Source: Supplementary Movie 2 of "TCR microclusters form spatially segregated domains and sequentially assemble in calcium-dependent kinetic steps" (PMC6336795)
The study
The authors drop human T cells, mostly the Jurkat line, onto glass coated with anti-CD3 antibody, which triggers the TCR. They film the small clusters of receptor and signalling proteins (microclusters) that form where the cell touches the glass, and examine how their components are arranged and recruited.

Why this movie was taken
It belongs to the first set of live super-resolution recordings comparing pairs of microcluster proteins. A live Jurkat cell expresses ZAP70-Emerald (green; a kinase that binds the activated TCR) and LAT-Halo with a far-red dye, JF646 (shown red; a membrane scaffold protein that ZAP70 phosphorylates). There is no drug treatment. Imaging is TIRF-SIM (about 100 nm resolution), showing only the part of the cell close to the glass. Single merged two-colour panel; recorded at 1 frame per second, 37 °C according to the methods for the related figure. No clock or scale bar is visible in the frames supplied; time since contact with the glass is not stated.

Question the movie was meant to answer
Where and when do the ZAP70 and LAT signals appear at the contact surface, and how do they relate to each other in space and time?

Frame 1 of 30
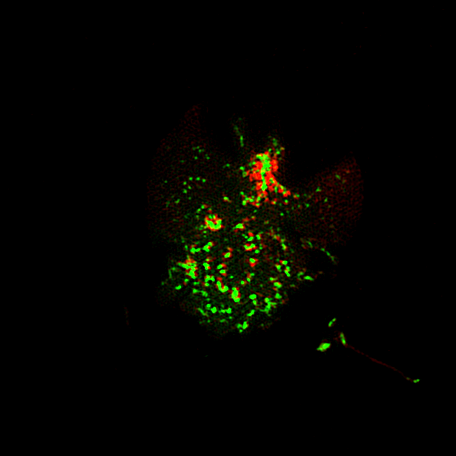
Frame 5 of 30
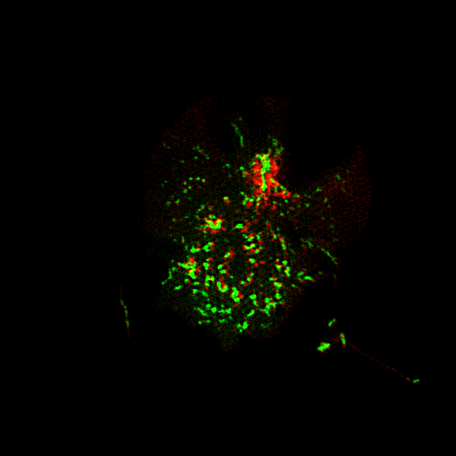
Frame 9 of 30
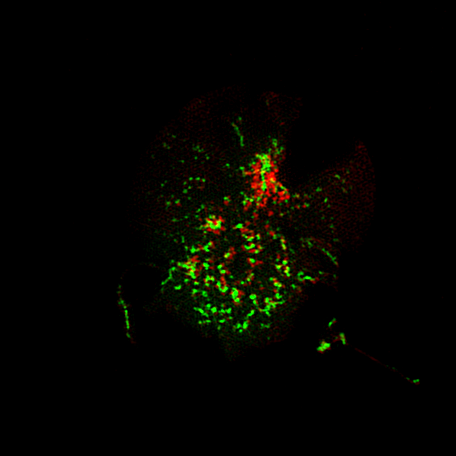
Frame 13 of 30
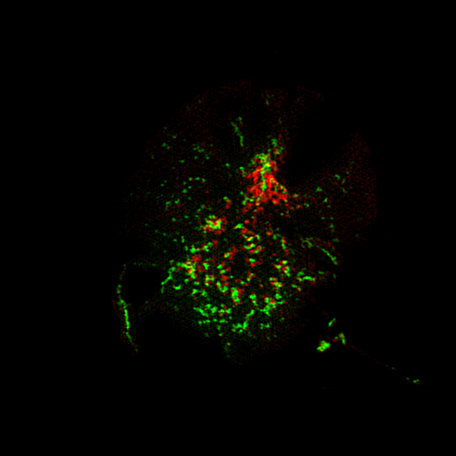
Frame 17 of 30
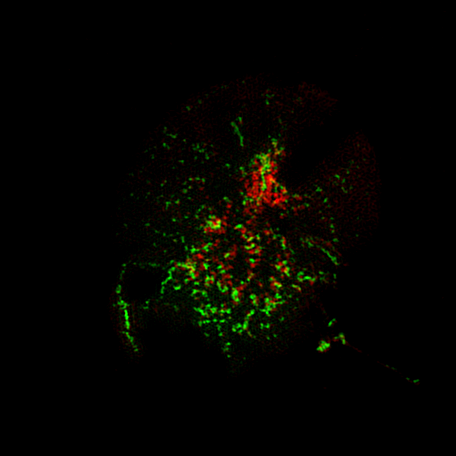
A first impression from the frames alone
ZAP70 stays fixed while LAT forms beside it, stretches and slides away, so kinase and scaffold are separate, mechanically uncoupled domains. In the frames, ZAP70 clusters keep their outlines while neighbouring LAT patches lengthen, draw tails and separate, mostly inward (solitary cluster, about frames 9-20; left-lobe arc, frames 5-13). By frames 21-30 much inner LAT forms a loose network only partly apposed to ZAP70. Antibody can pin TCRs, and LAT can be crosslinked through Grb2-SOS (established). Inference: the receptor site acts as a fixed nucleation point from which LAT assemblies are shed and carried by actin. It may do so repeatedly, since a second LAT patch sits inside the arc after the first leaves. This would imply that signalling can continue away from the kinase.

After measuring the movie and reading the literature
Scaffold patches drift inward from fixed kinase clusters
In the one T cell filmed here, the kinase ZAP70 stays in place on the antibody-coated glass while many neighbouring patches of the scaffold LAT move towards the cell centre, a separation the source paper already shows for the LAT partners Grb2 and SLP-76 and attributes to pulling by actin flow.

What cannot be tested here comes first: actin is not imaged, no inhibitor or LAT mutant is filmed, and Movie 3, the other ZAP70 recording with a signalling-domain partner measured the same way, shows no flow of SLP-76 (0 of 51 windows). So the reader's general claim, that kinase and scaffold are mechanically uncoupled domains, is not kept. What is kept concerns one cell.

In that cell the observation holds. ZAP70 does not move: green registers within 0.25 px over 30 frames, and 2 of 115 inner tracks move more than 2 px in 7 s. For LAT it is 67 of 105, with median displacement 2.42 against 0.23 px. ZAP70 dimmed to LAT level and made noisier than LAT reaches only 0.59 px. Texture flow is inward for LAT, 1.17 px per 8 s (null 0.07 +/- 0.16), absent for ZAP70, and the method recovers imposed inward motion. LAT streaks slope away from vertical ZAP70 streaks in kymographs, most clearly beside the solitary cluster.

Several measurements temper this. That 75% of LAT movers go inward proves little alone, since noised static ZAP70 gave a similar fraction from few movers, though almost no mean inward shift. LAT's distance from ZAP70 rises from 1.40 to 3.58 px, but static LAT would give 2.1-2.3. The solitary cluster itself changes modestly and one LAT patch never leaves. LAT tracks are short, so turnover or vesicle arrival may contribute.

Elsewhere, Grb2/SLP-76 spots leave a fixed ZAP70 rod in Movie 6, judged by eye, and the receptor pair in Movie 1 shows no inward bias. Detachment thus appears in 1 of 2 other movies that could show it.

The best account for this cell, about 80%, is receptors pinned by antibody and LAT pulled by actin flow; the motion is seen, the cause inferred. Repeated shedding is unresolved, and continued signalling away from the kinase is untested.

The source paper already describes this detachment and offers actin pulling as the cause (Supp Fig 5; Discussion). PMC3160965 cites 2008 work on SLP-76 leaving stationary ZAP70, and PMC6624021 ties LAT condensates to actin. What remains is a matter of degree: the paper says most signalling domains stay immobile 'as shown in Fig. 1', yet Fig 1b is this very cell, and most of its persistent LAT tracks move.

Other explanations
1. Drift, channel offset or tracking noise as main cause: <3%. Against: ZAP70 registers within 0.25 px, noise-matched ZAP70 does not reproduce the displacement, flow is centripetal. For: small unexplained red offsets.
2. Bleaching or contrast loss: contributes to the distance measure only; does not produce directed flow.
3. LAT turnover, or arriving LAT vesicles, rather than sliding of one patch: about 30% as a contributor. For: short LAT tracks, LAT vesicle recruitment by TIRF-SIM (PMC5964120, abstract). Against: continuous sloped streaks and directed flow.
4. Repeated shedding from one fixed site: about 35%. For: successive spots in Movie 6. Against: 1 site in this movie with one further patch of unresolved origin.
5. Signalling continuing away from the kinase: not testable, no phosphorylation readout; against it, isolated clusters were only marginally phosphotyrosine-positive (PMC3160965).

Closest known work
PMC6336795 (source, opened): nearest. Same system; signalling domain detaches from fixed ZAP70, attributed to actin. Differs: Grb2/SLP-76 rather than LAT, and says most stay immobile.
PMC3160965 (opened): on immobile ligand ZAP70 is less mobile than SLP76 and LAT; cites Nguyen, Sylvain and Bunnell 2008 (Immunity, not opened) for SLP76 nucleating around stationary ZAP70 and then moving to the centre. Differs: mainly fixed-cell PALM.
PMC6624021 (opened): LAT condensates move radially, coupled to actin by Nck/WASP; bilayers, no ZAP70 comparison in passages read.
PMC9718779 (opened, passages): LAT condensates from single receptors; no matching separation found in passages read.
PMC5964120 (abstract only): LAT vesicle recruitment, a rival source of mobile LAT.
Left as new: only a number, 67 of 105 persistent LAT tracks moving in this one cell.

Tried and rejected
Global registration of red settles 1.5-2 px from frame 1; unexplained, so local measures were used. A first flow script returned nothing and was rerun reduced. The solitary cluster alone would be weak evidence. Checks were aimed at wrong coordinates and are not used. Not done: quantitative tracking of Movie 6; reassignment of individual LAT patches to random ZAP70 neighbours (only shuffled flow vectors and displaced masks were used as nulls); bead registration (no beads). The cell centre for 'inward' was set by hand. Searches for the 2008 Immunity paper did not return it.

